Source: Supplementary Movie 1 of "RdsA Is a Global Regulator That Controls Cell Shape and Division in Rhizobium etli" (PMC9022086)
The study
The authors examine what the predicted hybrid histidine kinase RdsA does in R. etli, a rod-shaped, nitrogen-fixing bean symbiont. They compare the wild-type strain CE3 with a conditional knockdown strain, following living cells by time-lapse microscopy.

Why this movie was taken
It is the wild-type reference (strain CE3, no knockdown). Cells were grown for 9 h in liquid PY medium, then spotted on a 1% agarose pad made with MMY minimal medium and kept at 30°C. Imaging is label-free DIC with a 100X oil objective, so grey levels are optical contrast and not a fluorescent marker. One image was taken every 10 min; the stated interval is 0:00 to 2:20 h (15 frames). There is a single image panel, with a fixed block of caption text below it that is not part of the specimen. No clock or scale bar is visible in the frames supplied.

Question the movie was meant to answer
How do the size, shape and number of wild-type cells change over time, if at all, and where on the cell does any change occur?

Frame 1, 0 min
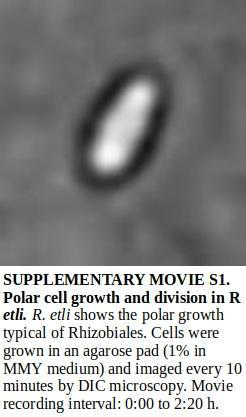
A single wild-type *Rhizobium etli* cell sits on the agarose pad as a short, unbranched rod, probably early in its division cycle, since it shows no constriction at midcell. Its shape is held by a peptidoglycan wall under turgor, sandwiched between the inner and outer membranes. To lengthen, the cell must open that wall and insert new material without bursting. *E. coli* does this along its sidewalls, guided by MreB. Rhizobiales such as *Agrobacterium* and *Sinorhizobium* lack MreB and instead add wall mainly at one pole, the new pole left by the last division, before synthesis shifts to midcell and FtsZ directs septation. The caption says *R. etli* also grows this way, but one frame cannot show it. The test is whether one end advances while the rest of the cell keeps its shape, giving the baseline against which loss of RdsA can be judged.

The cell is slightly asymmetric, one end a little broader than the other, though this alone does not tell old pole from new. Both ends are more refractile than the middle, possibly from dense cytoplasm or storage granules such as polyhydroxybutyrate, but label-free optics cannot identify them. The cell has also just moved from rich PY to minimal medium, so it may still be adapting.

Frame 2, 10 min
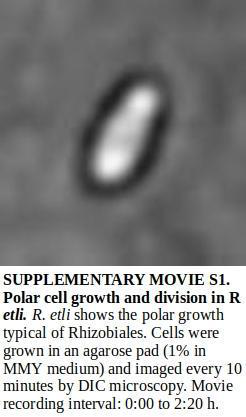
The cell has not convincingly lengthened in these 10 min. Both ends have moved together by about the same amount, but so has the texture of the surrounding pad, so the whole field has shifted; against the pad neither pole has clearly advanced. This fits slow growth as well as a lag after the change to minimal medium: if the cell takes two to three hours to double, which is a guess here, 10 min would add only about 5% to its length, close to what this blurred outline can resolve.

The narrower end now looks a little more set off from the broader body, with a slight shoulder along one flank. That might be an early sign of new, thinner wall at a growing pole, but a small tilt or change of focus could produce the same look, as it could the slightly weaker contrast between the two refractile ends. The cell shows no convincing constriction, so septation has not visibly begun.

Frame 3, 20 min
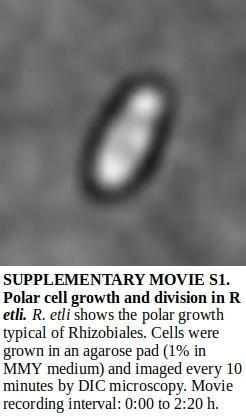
The cell is still in a slow phase, with at most a few percent of new length and no constriction. The distance between its two refractile ends has grown slightly, but this is near the limit of the blurred outline, and neither pole has clearly advanced relative to the other. Polar growth is therefore still unproven.

The clearer change is inside the cell. The narrower end now holds a compact, rounded refractile body, separated from the rest by a dimmer zone, and a faint third patch has appeared along one flank near the middle. The outer outline stays smooth beside that zone, which also lies well away from midcell, so it is probably not a septum. Cytoplasm or storage granules may have redistributed around a less refractile nucleoid, though a small focus shift could contribute, since overall contrast has dropped. This weakens my earlier suggestion that the shoulder marks new polar wall: the set-off look comes mostly from the cell's contents, not its envelope.

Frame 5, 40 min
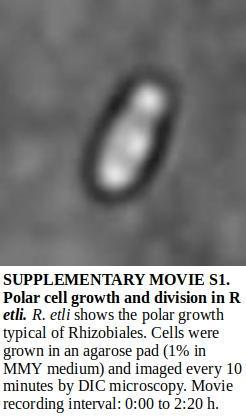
The cell is now lengthening measurably: it has gained roughly 5% in 20 min while its width stays about the same. This would fit a doubling time of several hours, so growth on the new medium is still slow. Against the texture of the pad, the narrower end makes nearly all of the advance and the broad pole hardly moves. The broad body also keeps its width, and begins to taper at the same distance from its own pole as at the start, whereas lengthening along its sides would have carried that shoulder outward. This is what wall synthesis confined to the narrower end predicts, though it cannot place the insertion at the very tip.

Inside, the faint flank patch has become a distinct third refractile body, lying nearer the broad end. The gap between it and the body in the narrower end has widened, while its distance from the broad-end body has not. That also points to the narrower half, but granules or dense cytoplasm can move and are not fixed wall markers. The narrower end looks more set off, with a shallow waist in the refractile interior. Part of that waist may only be the dimmer contents there, though some envelope narrowing remains possible; I see no septum.

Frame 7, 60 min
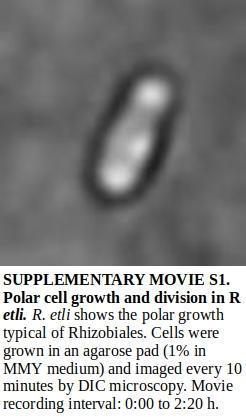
The cell keeps elongating and has sped up, adding about 8% in 20 min, against roughly 5% over the previous 20. Its width barely changes, so wall is being added along the length and not around the girth. Against the pad, the narrower end again makes most of the net advance, several times that of the broad end, and the broad body still tapers at the same distance from its pole. Repeated over two intervals, this strengthens the case that growth lies in the narrower part, as polar growth predicts.

The flank body moved toward the narrower end by 50 min, then returned, so it is mobile inside the cell, like a granule or a dense patch of cytoplasm. My 40 min use of its spacing as support for growth in the narrower half was therefore weak; the outline is the better evidence.

The narrower end has a fuller, rounded tip beyond a shallow waist. That could be new polar wall widening as it matures, but the waist is well off midcell and not deepening clearly, so septation is still not visible.

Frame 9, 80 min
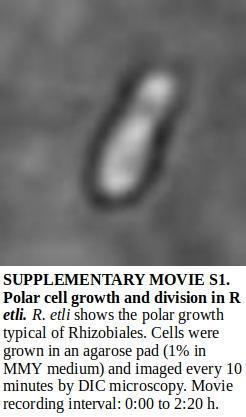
The cell is elongating steadily, adding 8-10% in 20 min, most of it from the narrower end. That end advances against the pad by about twice as much as the broad end recedes, and the broad half keeps its width, its rounded cap and the position of its shoulder. The part beyond the shoulder, under a third of the cell at the start, is now about half of it. This third interval with the same bias strengthens the case for wall insertion in the narrower part, near what is probably the new pole.

The narrower half now forms a slimmer extension of the broad body, as if new wall were being laid down at a smaller diameter. My 60 min suggestion that the tip was widening looks wrong, because it is no fuller now.

A dim band and a clearer dip on one flank separate the tip region from the rest. They lie about a third of the way from the narrow tip, and the opposite flank is nearly straight, so this could be an early, off-centre constriction but not yet a convincing septum. The flank body has blended by 70 min into one elongated refractile region, through redistributed contents or changed focus.

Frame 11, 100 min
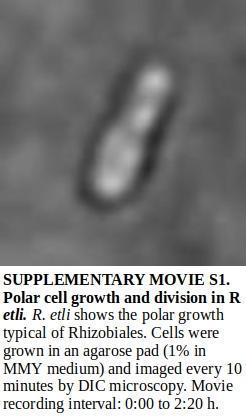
The cell keeps elongating, by roughly 7%, and now looks like two compartments: the broad old-looking body and the slim extension, of nearly equal length. The rod seems to shift sideways, but the pad texture shifts with it; once that is allowed for, the narrow end again advances about three times as far as the broad end recedes. The broad body still drops in width at nearly its original distance from its own pole. If the slim half is mostly new wall, steady growth there carries their boundary toward midcell. In *Agrobacterium*, FtsZ rings first form off-centre, nearer the new pole, and reach midcell as that pole keeps growing (PMC5900048), so the same geometry may be at work here.

By 90 min the elongated refractile region has begun to separate, and by 100 min one body lies in the slim half, just beyond a narrowing close to midcell that now shows on both flanks. My 80 min candidate constriction nearer the tip now looks wrong; that dim band is more likely a gap between contents, since the outline there does not pinch. The midcell narrowing is a better candidate division site, but much of it is a step in width, and no septum is resolved.

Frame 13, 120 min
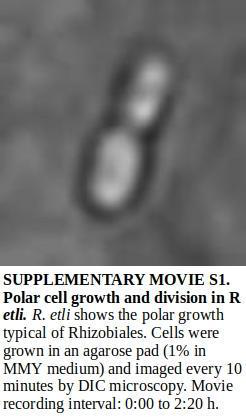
The cell is now dividing: the narrowing near midcell has become a true constriction. At 110 min both flanks already pinch in, and the refractile interior there is less than half as wide as the broad body and clearly thinner than the slim half beyond it. By 120 min the pinch is deep and a dark band crosses the interior. The broad compartment has gained a rounded inner end where it used to taper into the slim half. This is more than the step in width I hesitated over at 100 min. Beneath it, an FtsZ ring is probably directing inward synthesis of wall that will form two new poles. Blurred DIC cannot show whether the cytoplasms are sealed, and the halves remain attached.

The whole cell still lengthens by about 10%, but the pattern has changed: the narrow end no longer leads, both outer ends recede from the constriction, and against the pad the broad end now moves farther. That would fit wall insertion shifting from the pole to midcell, as known in *Agrobacterium* (PMC8546619), though one part of the cell pushing the other along the pad could contribute. The future daughters look unequal, the slim one narrower and somewhat shorter.

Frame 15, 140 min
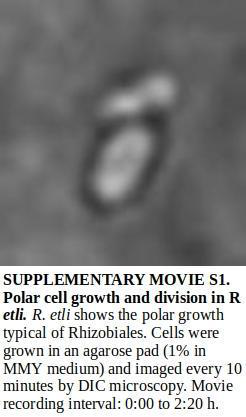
The cell has divided: one rod has become two separate-looking daughters by 140 min. At 130 min the pair bends sharply at the constriction, by roughly 35°, a hinge that suggests the septal wall was already thin or partly split. By 140 min both daughters have turned, and the slim one has slid across the rounded inner pole of the broad one, so its side, not its inner tip, faces that pole. A continuous wall could hardly allow this, so separation is probably complete, after FtsZ-directed septation and cleavage of the shared peptidoglycan by hydrolases. Growth under the pad's confinement may have pushed the daughters apart sideways. Blurred DIC cannot show when the cytoplasms sealed.

The daughters remain unequal, the broad one keeping the width of the original broad half and the slim one about a third narrower. This fits a broad daughter made of old body and a slim one made mostly of new growth. The broad daughter is shorter than the starting cell, however, so the slim one probably also inherited some original wall. Rotation and possible tilt prevent measuring growth here. Whether the fresh inner poles grow next, as the polar model predicts, lies beyond this movie.

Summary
*R. etli* enlarges by opening its peptidoglycan wall and inserting new material under turgor. In related Rhizobiales this occurs mainly at the new pole, then shifts to midcell for FtsZ-directed division (PMC8546619). This wild-type cell grew little for 20 min, perhaps adapting to minimal medium. It then elongated at near-constant body width, by roughly 5-10% per 20 min. From 20 to 100 min the narrower end made most of the advance against the pad, while the broad body kept its width and the position of its shoulder. Refractile contents, possibly storage granules, rearranged throughout.

By 100 min the rod comprised a broad body and a slim half, joined at a narrowing near midcell. That narrowing was pinched on both flanks at 110 min and deep at 120 min, the pair bent there at 130 min, and two unequal daughters lay apparently separated at 140 min. The broad daughter is shorter than the starting cell, so the slim daughter, though mostly new growth, probably inherited some original wall.

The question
The movie answers most of this. Number is clear: one cell becomes two (0, 120 and 140 min), although complete separation is inferred from the slim daughter's changed position. The rod lengthens by roughly 30-40% by 100 min, with little widening of the broad body, and changes from a smooth short rod to a broad-and-slim form before constricting near midcell (0, 60, 100, 110 and 120 min).

The site of growth is the narrower part. The broad body drops in width at nearly the same distance from its own pole throughout, whereas lengthening along its sides would have carried that shoulder outward. The part beyond it grows from under a third of the cell to over half by 100 min. Blur and the lack of wall markers prevent localising insertion to the tip itself. From 100 to 120 min the narrow end no longer leads and both ends recede from the constriction, as expected if growth shifts to midcell. One-sided growth is well supported in this single cell; insertion at the very pole, and that this pole is the new one, are inferred.

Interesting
1. The daughters differ in width and probably in size. *Sinorhizobium* also divides asymmetrically, with a slightly smaller daughter, the one from the compartment that held the growing pole (PMC7822825). This could give them different growth rates or next division times. I am confident of the width difference, less of size because the slim cell may be tilted. Tracking many lineages with a membrane dye would test it; pulse-chase with fluorescent D-amino acids would show how much old wall each inherits.

2. The refractile bodies rearrange, and the slim half holds two by 100 min. They might be polyhydroxybutyrate granules moving around the nucleoid and being shared between daughters. Confidence is low, since focus alters their contrast. Nile red with a DNA stain, and a *phaC* mutant, would test this.

3. The daughters bend at 130 min, then the slim one lies across its sister's inner pole. Uneven splitting of the septal wall could make a hinge, or pad confinement could push them sideways. The movement is clear; its cause is a guess. Faster imaging with a septal wall label, in hydrolase mutants and on softer pads, could separate these.

